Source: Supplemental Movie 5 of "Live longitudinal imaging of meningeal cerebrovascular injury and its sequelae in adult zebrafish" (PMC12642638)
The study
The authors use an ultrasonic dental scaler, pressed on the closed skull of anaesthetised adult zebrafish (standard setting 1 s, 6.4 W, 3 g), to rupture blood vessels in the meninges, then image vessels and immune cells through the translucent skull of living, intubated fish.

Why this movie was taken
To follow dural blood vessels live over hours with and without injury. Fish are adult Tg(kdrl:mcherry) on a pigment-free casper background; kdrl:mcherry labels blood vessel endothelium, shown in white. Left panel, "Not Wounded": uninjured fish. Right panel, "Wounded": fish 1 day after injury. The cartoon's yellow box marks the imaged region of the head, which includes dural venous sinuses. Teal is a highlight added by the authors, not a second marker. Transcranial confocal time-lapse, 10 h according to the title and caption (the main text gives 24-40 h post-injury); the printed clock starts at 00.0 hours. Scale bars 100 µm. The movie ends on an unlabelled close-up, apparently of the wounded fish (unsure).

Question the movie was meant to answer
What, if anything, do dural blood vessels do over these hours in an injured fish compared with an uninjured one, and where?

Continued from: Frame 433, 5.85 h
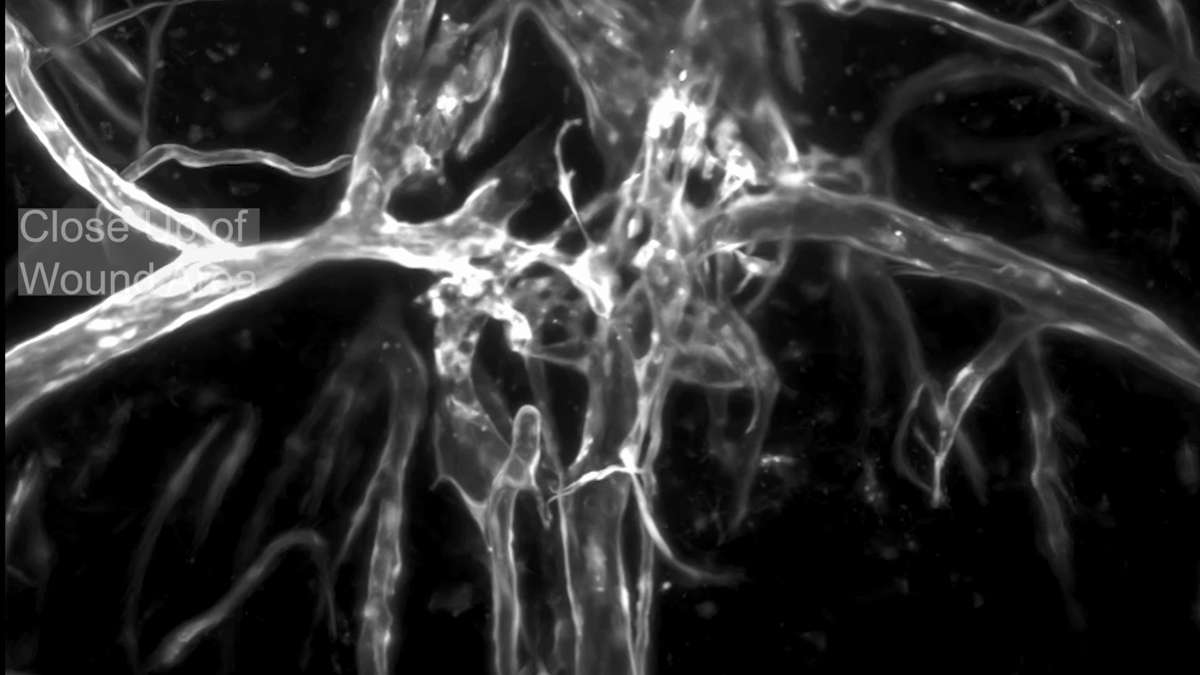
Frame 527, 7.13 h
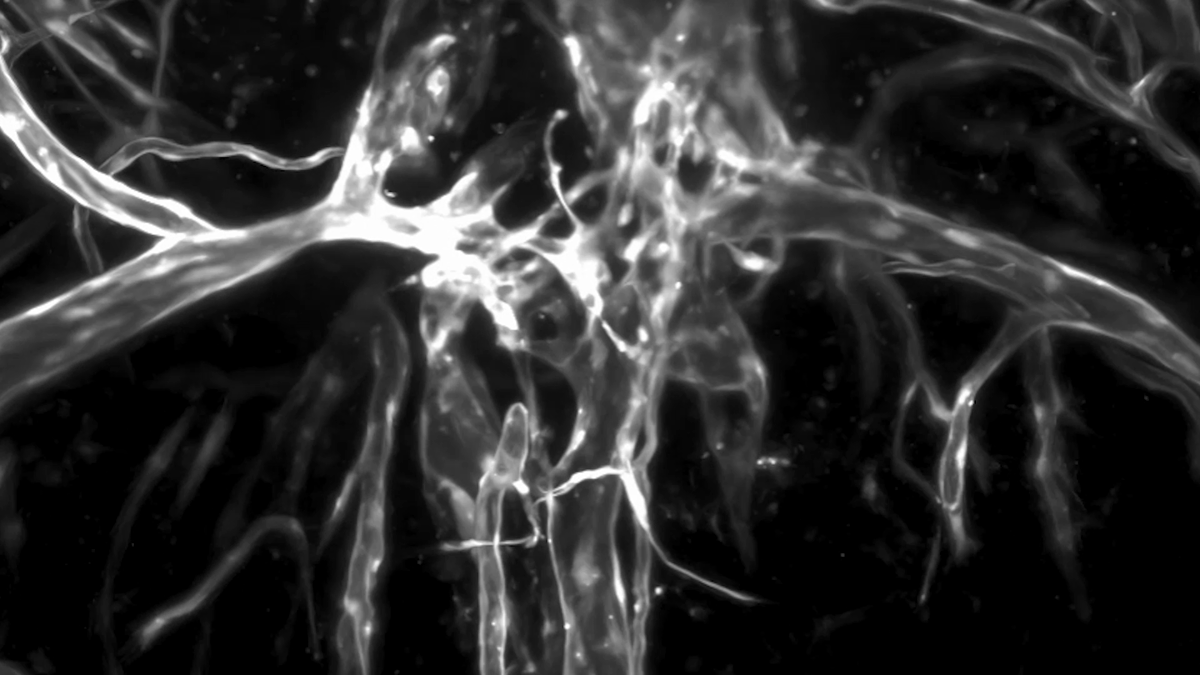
The injured vasculature is remodelling again as the recording replays, here its first 3 h or so, with growth and loss side by side. Below the lateral sinus, the pointed branch throws out a long, hair-thin process, while the short spike on its flank breaks into beads and vanishes. Behind the tip, a trunk with two bright borders around a dim slit lengthens by roughly 30 µm; this is probably an early lumen, or two strands enclosing a gap. The sprout thus seems to explore first and build its trunk behind, as known for tip and stalk cells. The curved side strand, which met the branch's tip at the start, is left on the trunk's flank as the sprout grows past it. The bridge to the neighbouring fine vessel stays bright.

The midline is active too. A hair-thin thread from the tangle to a neighbouring midline vessel sharpens and thickens into a clear link, a fine transverse process appears late beside the blunt finger-like vessel, and the curved process nearby reaches slightly further. Meanwhile, the arch's apex fades where it stands, leaving two separated arms. The finger-like vessel and lateral sinuses stay in place, so remodelling remains local.

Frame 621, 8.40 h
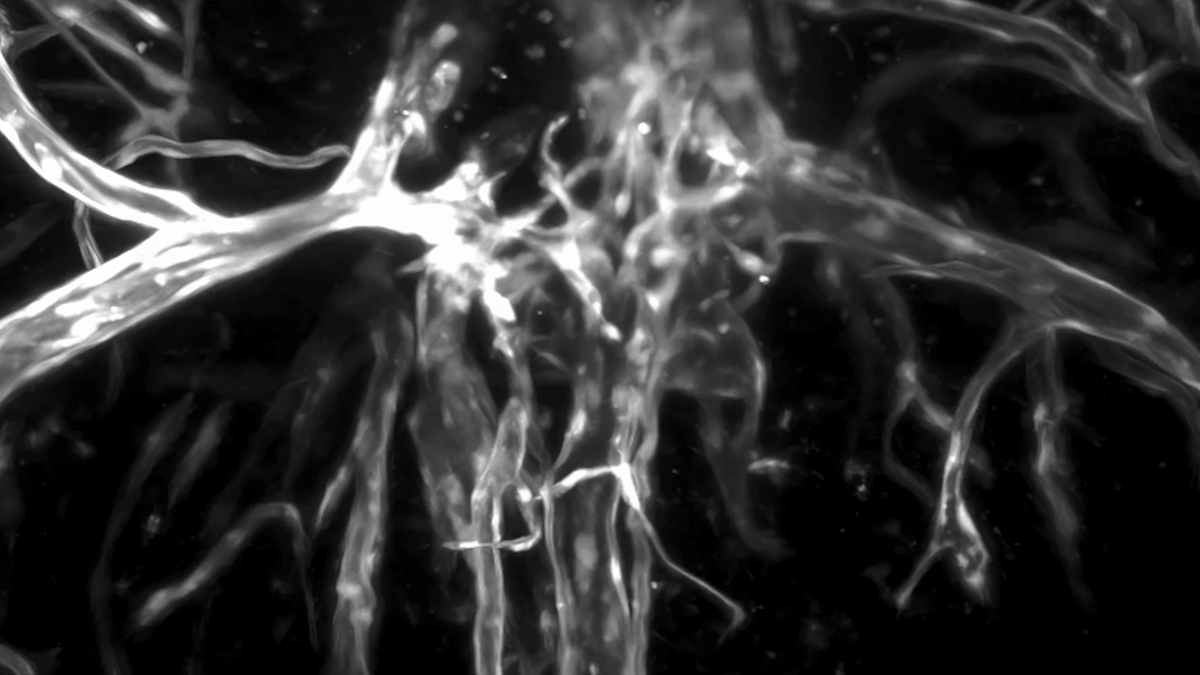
The injured fish's sprout is changing direction rather than simply lengthening. Its hair-thin leading process withdraws first, leaving a compact foot; the foot rounds up and broadens, and late in the interval it splits into two prongs around a small gap, the one nearer the midline reaching further from the lateral sinus. This fits a tip cell dropping one protrusion and testing others. The bright-bordered slit in the trunk does not close but runs on toward the fork, which favours a forming lumen, although the marker cannot show flow.

At the midline, the long curved process keeps its base but bends its tip into a small hook, another sign of probing. The finger-like vessel's rounded end looks narrower, close to a strand from the tangle, though contact is unproven. Above, the midline sheet's bright margin disappears and the remaining arch arm becomes patchier, so regression continues beside growth.

The lateral sinuses hold their shape; their opposite brightness changes probably reflect focus or tilt.

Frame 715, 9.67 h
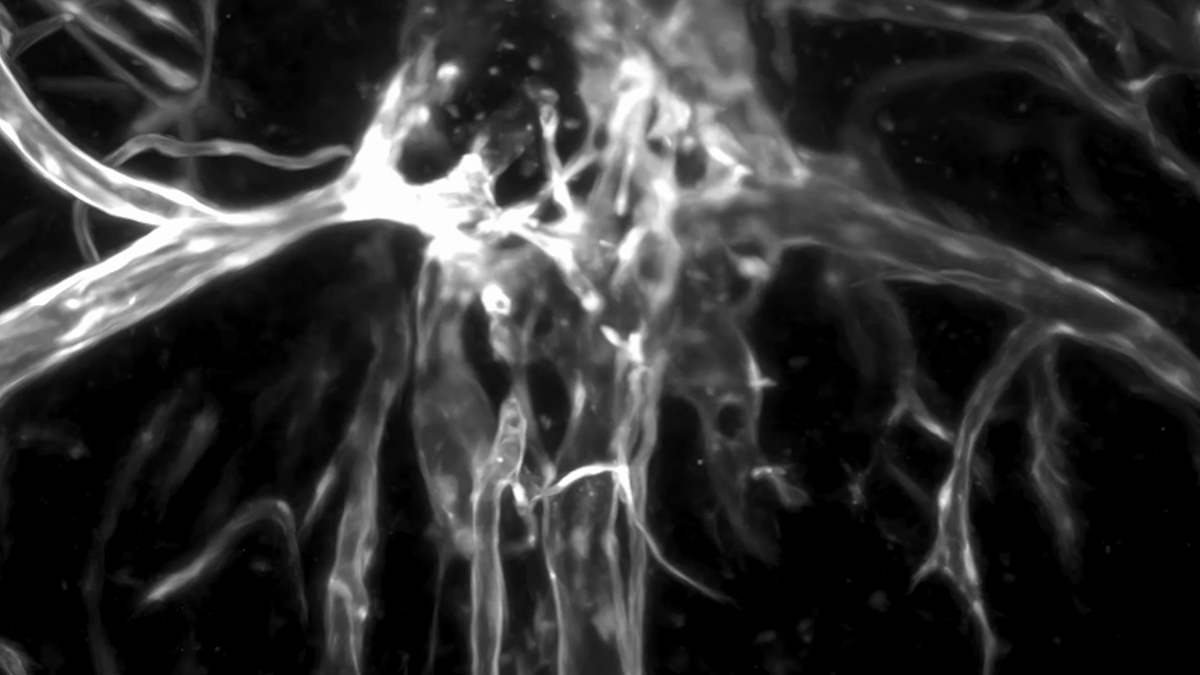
The injured fish's sprout has switched leaders. The prong nearer the midline, then the farthest-reaching, first lengthens a little more, then the other prong overtakes it at about 7.3 h of recording, growing steadily away from the lateral sinus while the former leader shrinks to a short spur. This fits a tip cell, or two competing ones, stabilising one route and withdrawing the other. The new leader has visibly joined nothing. Beside the trunk, the curved side strand thins and seems to part from the fine vessel above it, whereas the bridge to that vessel persists.

At the midline, links between strands are breaking. The strand descending from the bright stump, joined to a neighbouring midline vessel for hours, parts from it near 7 h. The strand keeps a blunt end, while a bright, pronged piece stays on the vessel, so an established link has been pruned or pulled apart. Another descending strand rounds into a ring-shaped knob as its tail toward the finger-like vessel fades, which weakens my earlier hint of contact there. The lower transverse process beside that vessel, present for about six hours, vanishes within minutes near the end.

The knobbed, hooked process rising from the tangle instead straightens and thickens, ending in a small cup-like tip: growth and pruning continue side by side.

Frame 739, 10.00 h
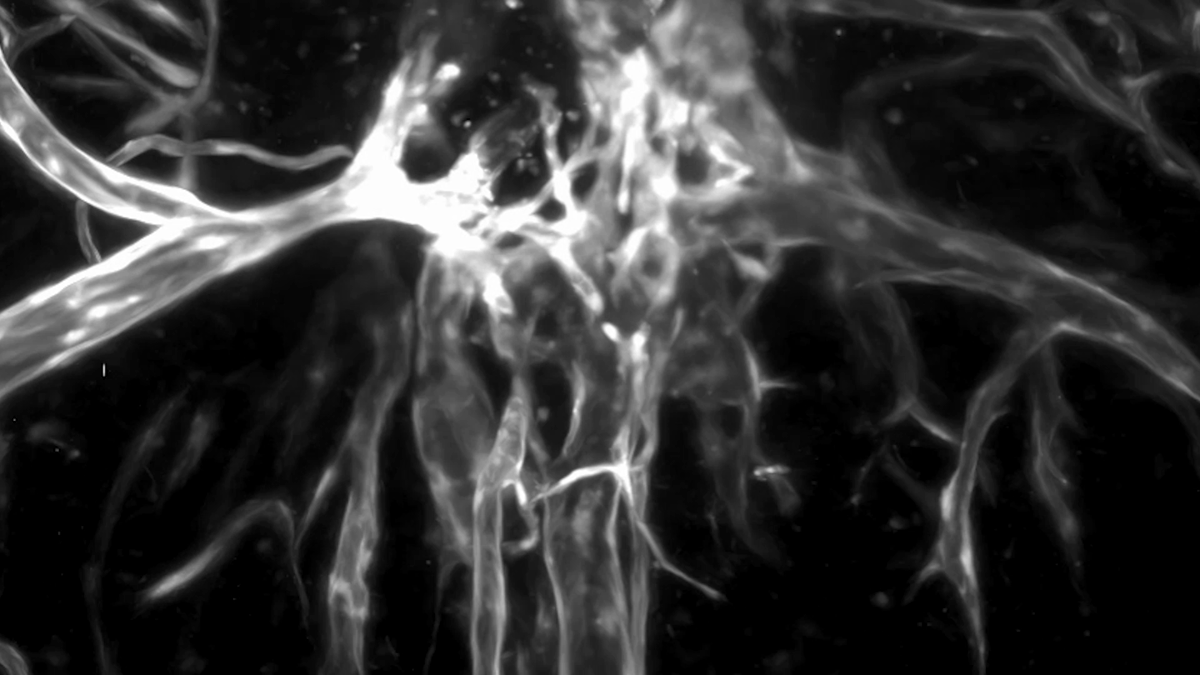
The injured fish's endothelium largely holds its new arrangement over these last 0.8 h of recording, with adjustments only at free ends. The strand from the bright stump and the pronged piece on the neighbouring midline vessel keep facing each other across a narrow gap without rejoining, which supports a real break. The nearby ring-shaped knob draws out into a short, blunt tube with a dim core, pointing at the finger-like vessel, whose own tip narrows beneath a faint strand. These ends may be approaching each other, but continuous endothelium is not visible between them.

The sprout keeps its chosen leader, now straighter. The former leader is not inert: its spur re-extends by nearly 20 µm and then shortens again, so the second route is still being sampled. The leader runs out of view, so its final length is unknown here. Of the two transverse processes beside the finger-like vessel, the bright upper one persists throughout, while the lower one that vanished does not return, leaving a faint stub. The lateral sinuses stay stable, so visible growth and pruning remain confined to the damaged midline and fine branches nearby.

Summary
Dural sinuses drain blood from the brain through endothelium-lined channels that are normally quiescent. The uninjured network kept its layout throughout its display, to 10.1 h on the printed clock, losing only one hair-thin strand. One day after injury, the other fish's endothelium remodelled locally, losing and building structures together.

At 00.0 h a thin wall joined the lateral sinus to a ragged midline sheet. Much of that wall lost its label near 1.5 h, and the midline arch lost its apex between 2.4 and 2.8 h, each within about half an hour and in place, leaving a bright stump below. Around the stump, processes formed a mesh; one link that had lasted hours broke near 7 h.

Below the opposite lateral sinus, a pointed branch put out a thin process of roughly 50 µm by 1.6 h, withdrew it by about 3.5 h, and forked by 4.8 h. The prong nearer the midline led until about 7 h, then shrank while its rival took over and reached some 30 µm further between 8.0 and 10.1 h. The close-up replays the same recording, so its events are not additional hours. It shows a bright-bordered slit lengthening behind the tip, probably an early lumen. The trunk stayed bridged to a neighbouring fine vessel from the start, but the leading tip completed no visible connection, and the marker cannot show flow.

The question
Partly answered. In the injured fish, dural vessels sprout from a fine branch at the edge of the vessel-poor wound area, while midline endothelium is lost and reorganised; the large lateral sinuses stay in place. In the uninjured fish, no sprouting and only one trivial loss appear. The side-by-side frames at 0.00 and 3.82 h (printed 00.0 and 8.0 h) show this best, and the close-ups at 5.61, 7.13 and 10.00 h resolve the sprout and midline. Growth of this branch is convincing. That injury caused it is supported, but rests on one fish each, without pre-injury images. Perfusion, lasting repair and molecular cause remain unanswered.

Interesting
1. The sprout changes leaders: one prong shrinks to a spur while its rival extends. Two tip cells may compete, or one cell may choose between protrusions. I am fairly sure of the switch, unsure of its cause. Mosaic endothelial labelling with a nuclear reporter, plus VEGF or Notch inhibition, would test this.

2. Midline wall disappears abruptly while nearby processes grow. The first losses are local, fast and in place, so cell death or rupture is more likely than retraction or focus drift, though that is a guess; slower dimming is less certain because fine detail declines in both fish. Lost flow could contribute. A death marker, intravascular dye and a blood-cell reporter would separate these.

3. Specks gather over the fading sheet and change position within minutes. Motile phagocytes carrying endothelial material are probable, since macrophages engulf vessel material in other zebrafish wounds (PMC6028026), but drifting debris is possible. Accumulation is moderately certain, identity is not. A macrophage reporter imaged with kdrl:mcherry would show engulfment, and macrophage depletion would test whether clearance affects regression or sprouting.

